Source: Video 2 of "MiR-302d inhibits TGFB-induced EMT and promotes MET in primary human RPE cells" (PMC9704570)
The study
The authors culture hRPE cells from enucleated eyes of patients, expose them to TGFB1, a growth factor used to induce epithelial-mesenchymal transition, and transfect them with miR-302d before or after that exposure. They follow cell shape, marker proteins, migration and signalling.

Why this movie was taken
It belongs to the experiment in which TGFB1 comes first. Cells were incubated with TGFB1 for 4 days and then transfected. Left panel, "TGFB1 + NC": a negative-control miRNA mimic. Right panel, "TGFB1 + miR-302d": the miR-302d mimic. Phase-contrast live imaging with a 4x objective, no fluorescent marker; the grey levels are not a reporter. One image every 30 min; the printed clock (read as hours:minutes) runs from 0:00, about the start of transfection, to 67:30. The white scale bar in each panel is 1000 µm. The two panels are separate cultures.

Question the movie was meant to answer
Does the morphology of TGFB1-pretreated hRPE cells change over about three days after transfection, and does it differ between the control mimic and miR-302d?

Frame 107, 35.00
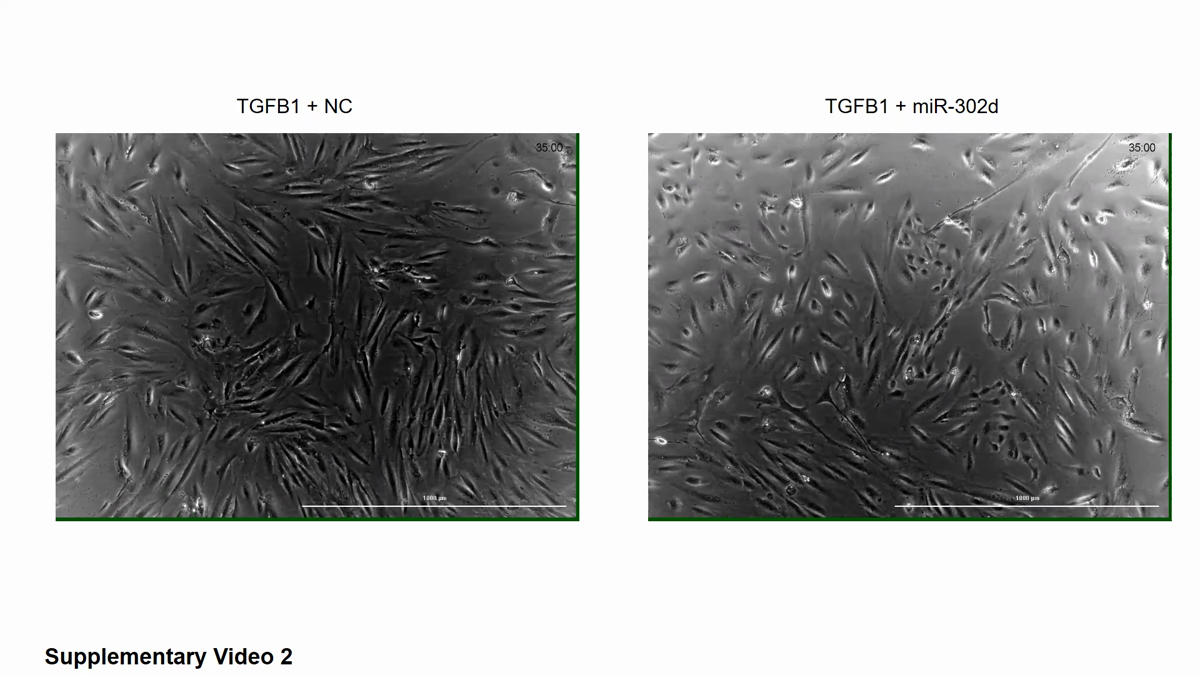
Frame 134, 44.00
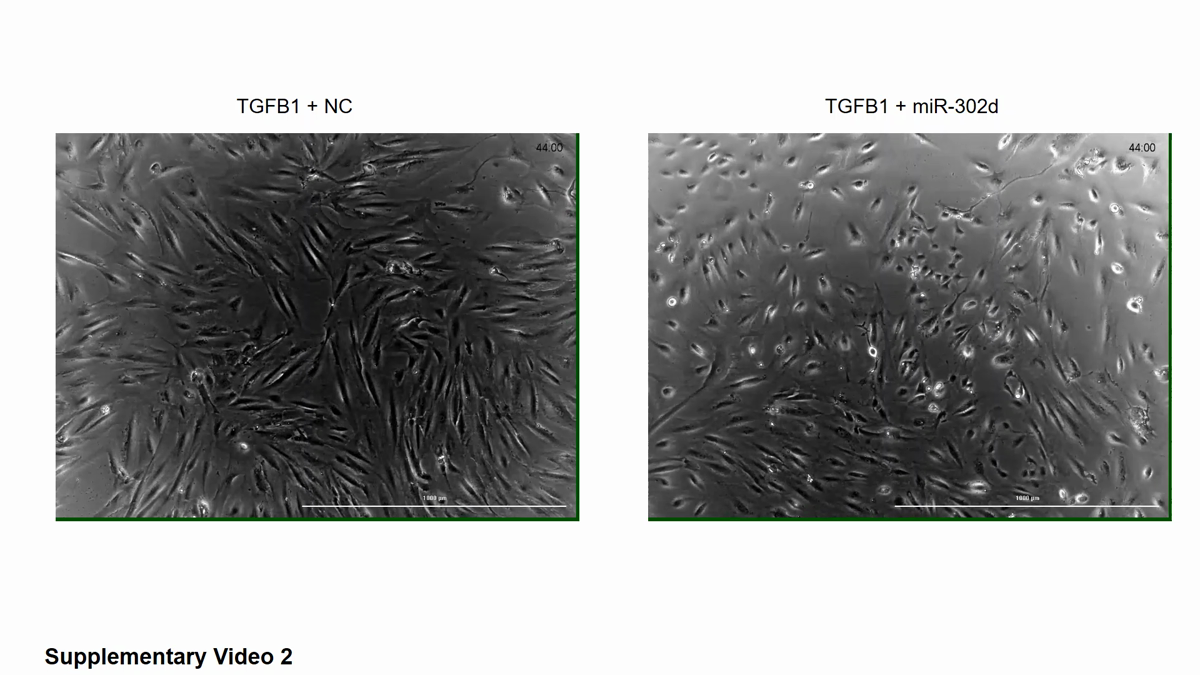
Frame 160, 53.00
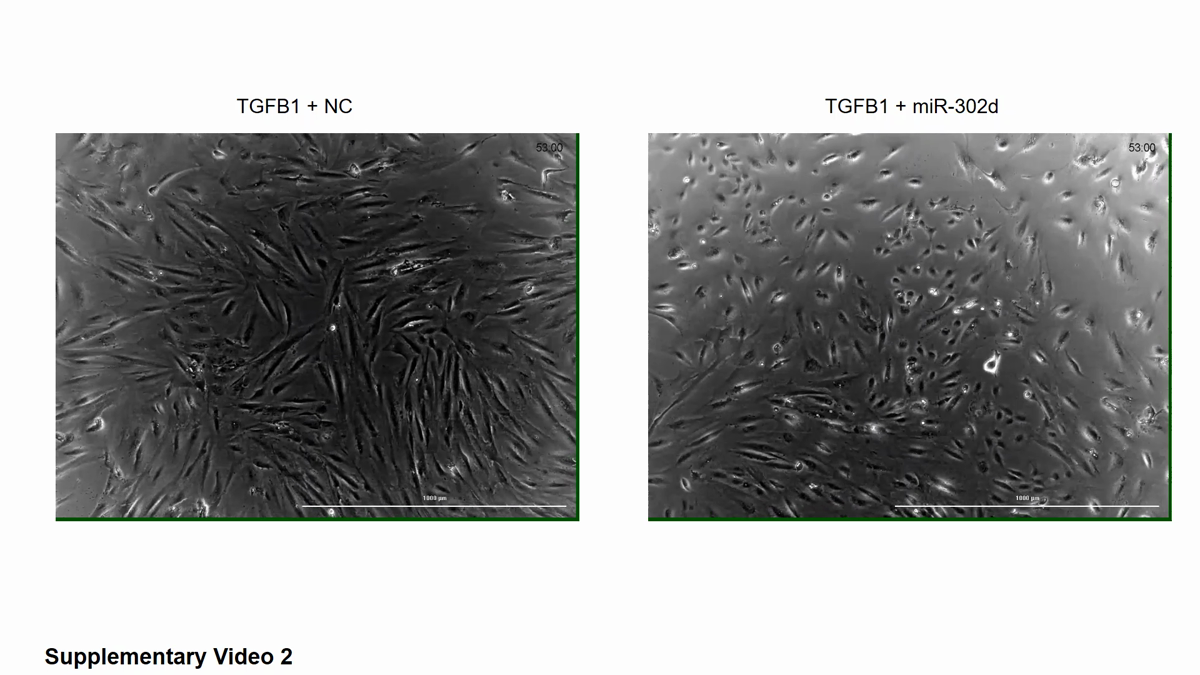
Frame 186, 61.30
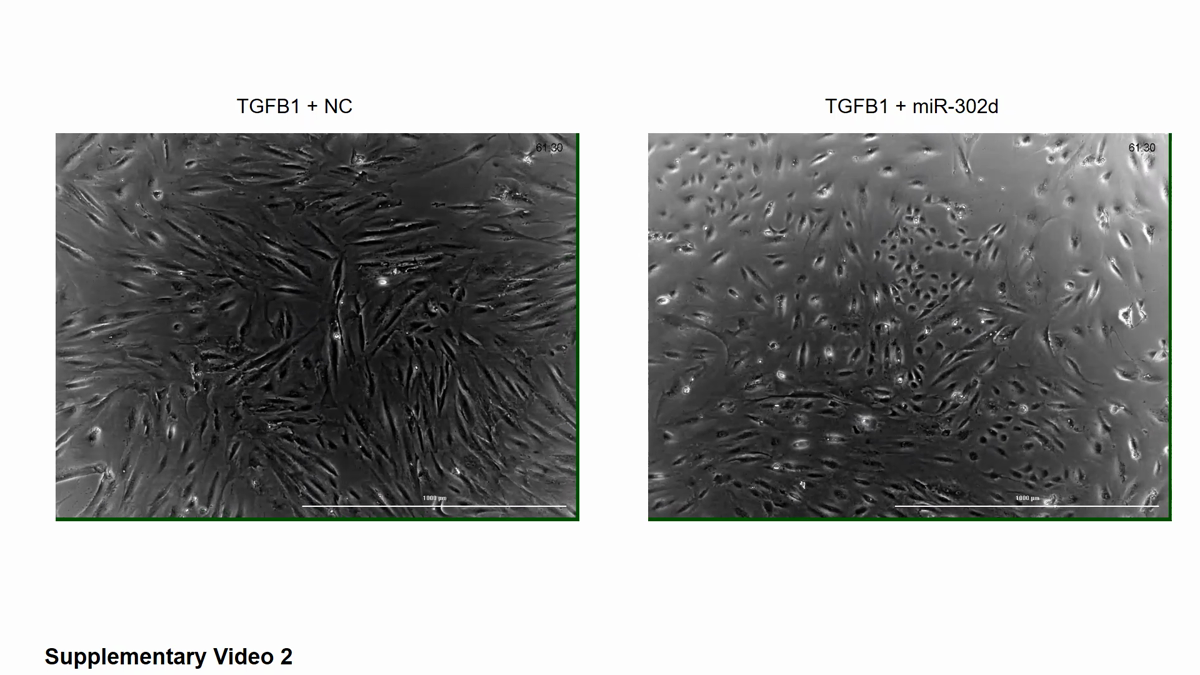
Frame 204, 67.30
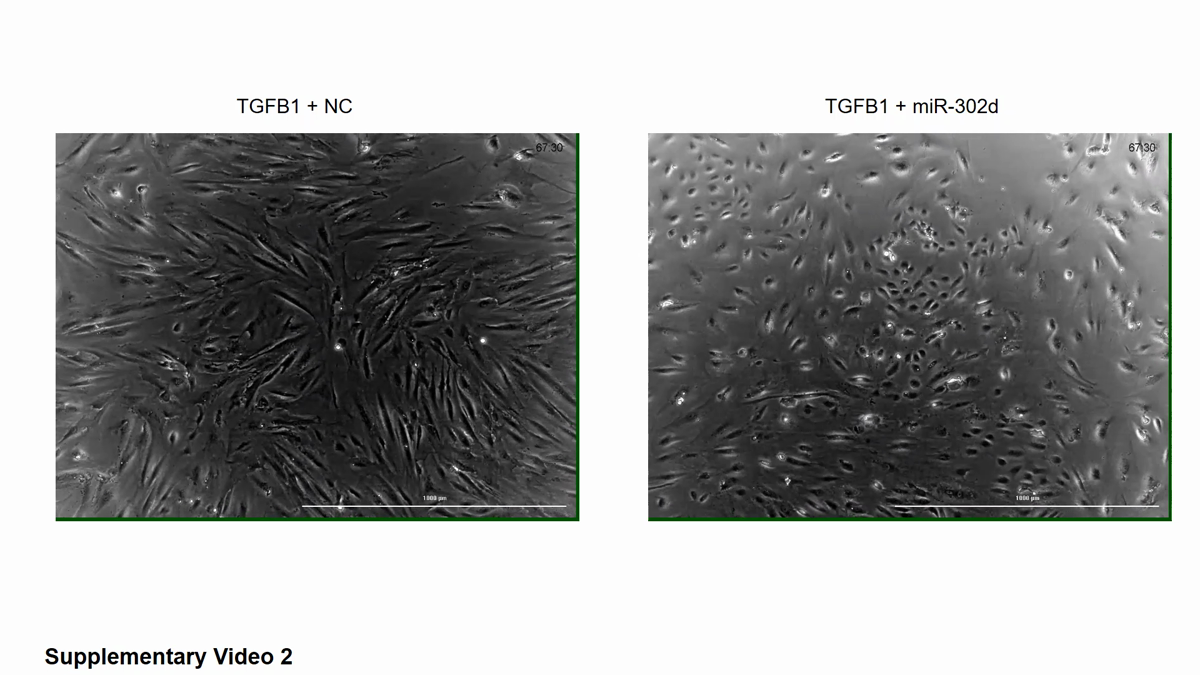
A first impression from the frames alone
Divisions at the upper island come in clusters about 11-12 h apart. Seen (frames and notes): neighbouring cells divide together at about 42:30-43:30, then about five at 53:30-55:30 (a chain of bright round cells at 54:00), then three at 65:30-66:30. Earlier scored divisions there are scattered between about 17:00 and 23:30. Established: related sister and cousin cells can keep correlated cycle times, and circadian or medium-change signals can gate division. Inference: 11-12 h is probably too short for one primary cell cycle, so two interleaved cohorts with cycles near 23 h (about 20, 43 and 66 h; and 54 h) would fit. A shared extrinsic gate, or chance with three clusters, also fits. Clonal timing would support these compact cells descending from a few founders instead of being converted in place.

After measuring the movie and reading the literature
Fast-dividing island cells, some dividing with close relatives
In one patch of small eye-pigment-layer cells treated with a microRNA, 17 followed cells divided again after about 12-19 hours, and four of the roughly nine cells that divided in one burst were grandchildren of a single cell, but whether kinship causes the bursts in general is not proven.

The first reader saw neighbours in the upper compact island of the miR-302d culture divide together near 43, 54 and 66 h and proposed clones, perhaps two cohorts with 23 h cycles. I removed duplicate frames (136 real images, 30 min apart) and viewed the island image by image from 4 h.

The bursts are there; that at 54 h has about nine divisions. But there are also bursts at 17-20 and 28-31.5 h, and many divisions between. Over 46 divisions the best period is 12.25 h (p=0.017), with nothing at 23 h. Counting relatives once, the period is no longer significant (p=0.07, 0.25, 0.37 as more relatives are removed).

The firm result is cycle length. Seventeen followed intervals have a median of 13.75 h (11.5-18.75 h); a separate tracker confirmed 10 of 17, median 13.6 h (12-17 h), and lost or disagreed on seven. Slower cells exist and are under-sampled. So the premise that 11-12 h is too short for a cycle is wrong, and the 23 h cohorts do not fit the cells followed.

One lineage is clear: a cell divides at 24.0 h, its daughters at 40.5 and 41.0 h, and all four granddaughters between 54.0 and 55.0 h, 4 of about 9 dividers in that burst. In a second set, four daughters of two cells dividing near 18 h divide at 29.75-31.5 h.

Whether kinship causes the bursts is not settled. Foursomes as tight as the 54 h clone arise by chance in 11% of draws; the sister test is p=0.016 for five pairs but 0.34 for the three tracker-confirmed pairs; bunching after removing clone mates is p=0.12 or 0.03 depending on the null. No kinship was shown in the 66 h burst. Chance overlap of families and local coupling remain open. A plate-wide gate gets no support from an impure detector, and a lower island bunches at other times.

Compact cells are present at 4-10 h, so part of this island grew by division. How much it adds to the shape change is untested; Figs 7 and 8 show altered markers after miR-302d, which outgrowth alone would not explain simply. NC has no matching island, so an effect of miR-302d on the cycle cannot be judged.

The paper shows the island in Fig 6A without comment and measures only shape. Kin similarity in cycle length is known (PMC7018508). The next test is full lineage tracking of compact and spindle cells in original-resolution data from several wells.

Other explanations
1. Chance overlap of a few independently cycling families: fits the 11% figure, the weak sister tests and the loss of the rhythm after removing relatives. Probability 0.3.
2. Local coupling between neighbours irrespective of kinship: kin are neighbours, so not separable here; (969,243) and (983,230), from another chain, join the 54 h burst. 0.1.
3. Plate-wide gate (medium, imaging, circadian): candidate events outside the island give no 12 h rhythm (p=0.19), nor does NC (p=0.98), and the lower island is bunched at other times. The detector is impure (recall 35/40, 35 of 54 island candidates matched), so this is weak evidence. No medium change during imaging is described. 0.07.
4. Two interleaved cohorts of about 23 h: against it, 10 of 10 tracker-confirmed intervals of 12-17 h and no excess at 23 h (p=0.40). 0.03.
5. Debris or death taken for mitosis: not for lineage events, where two daughters are seen; persistent bright dots, e.g. (930,261), (890,258), were left out.

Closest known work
Nearest opened: PMC7018508 (passages read): cycle lengths correlate in sisters, cousins and up to second cousins in neuroblastoma and mouse ES cell trees. Same: relatives in step. Differs: cell type, hundreds of cells there against 17 intervals here.
PMC7509927 (passages read): primary human RPE cells cocultured with ES cells become smaller and epithelioid, with more S-phase cells and lower p21/p27. Same: small, epithelioid, proliferating RPE cells. Differs: no miR-302d, no live lineages.
Abstracts only: PMC6299096 and PMC12002663 (lineage correlations, circadian control), PMC9237072 (miR-302 suppresses p21, G1/S, in pluripotent and embryonic cells).
PMC9704570 (source, opened): shape only.
Left as new: individual cycle times and one three-generation lineage in primary human RPE cells after TGFB1 and miR-302d. Seven searches found no such record.

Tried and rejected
Field-wide automatic mitosis detection: impure, used only as weak evidence on a plate-wide gate. Backward tracker: confirmed 10 of 17 intervals, lost or disagreed on 7. Sister-similarity test: first p=0.016, not robust. Claim that kin removal abolishes pair clustering: depends on the null (p=0.12 rounded, 0.02-0.03 unrounded), withdrawn. Foursome test of the 54 h clone: 11%, not exceptional. Link to a 5.5-6 h division: too crowded. Kin tracing of the 66 h burst: one divider goes back to a division at 48.75 h and one, by eye, to 54.5 h; no shared parent shown. S1 lineages: too dense. Compact cells in NC: none forming an island in 12 frames.

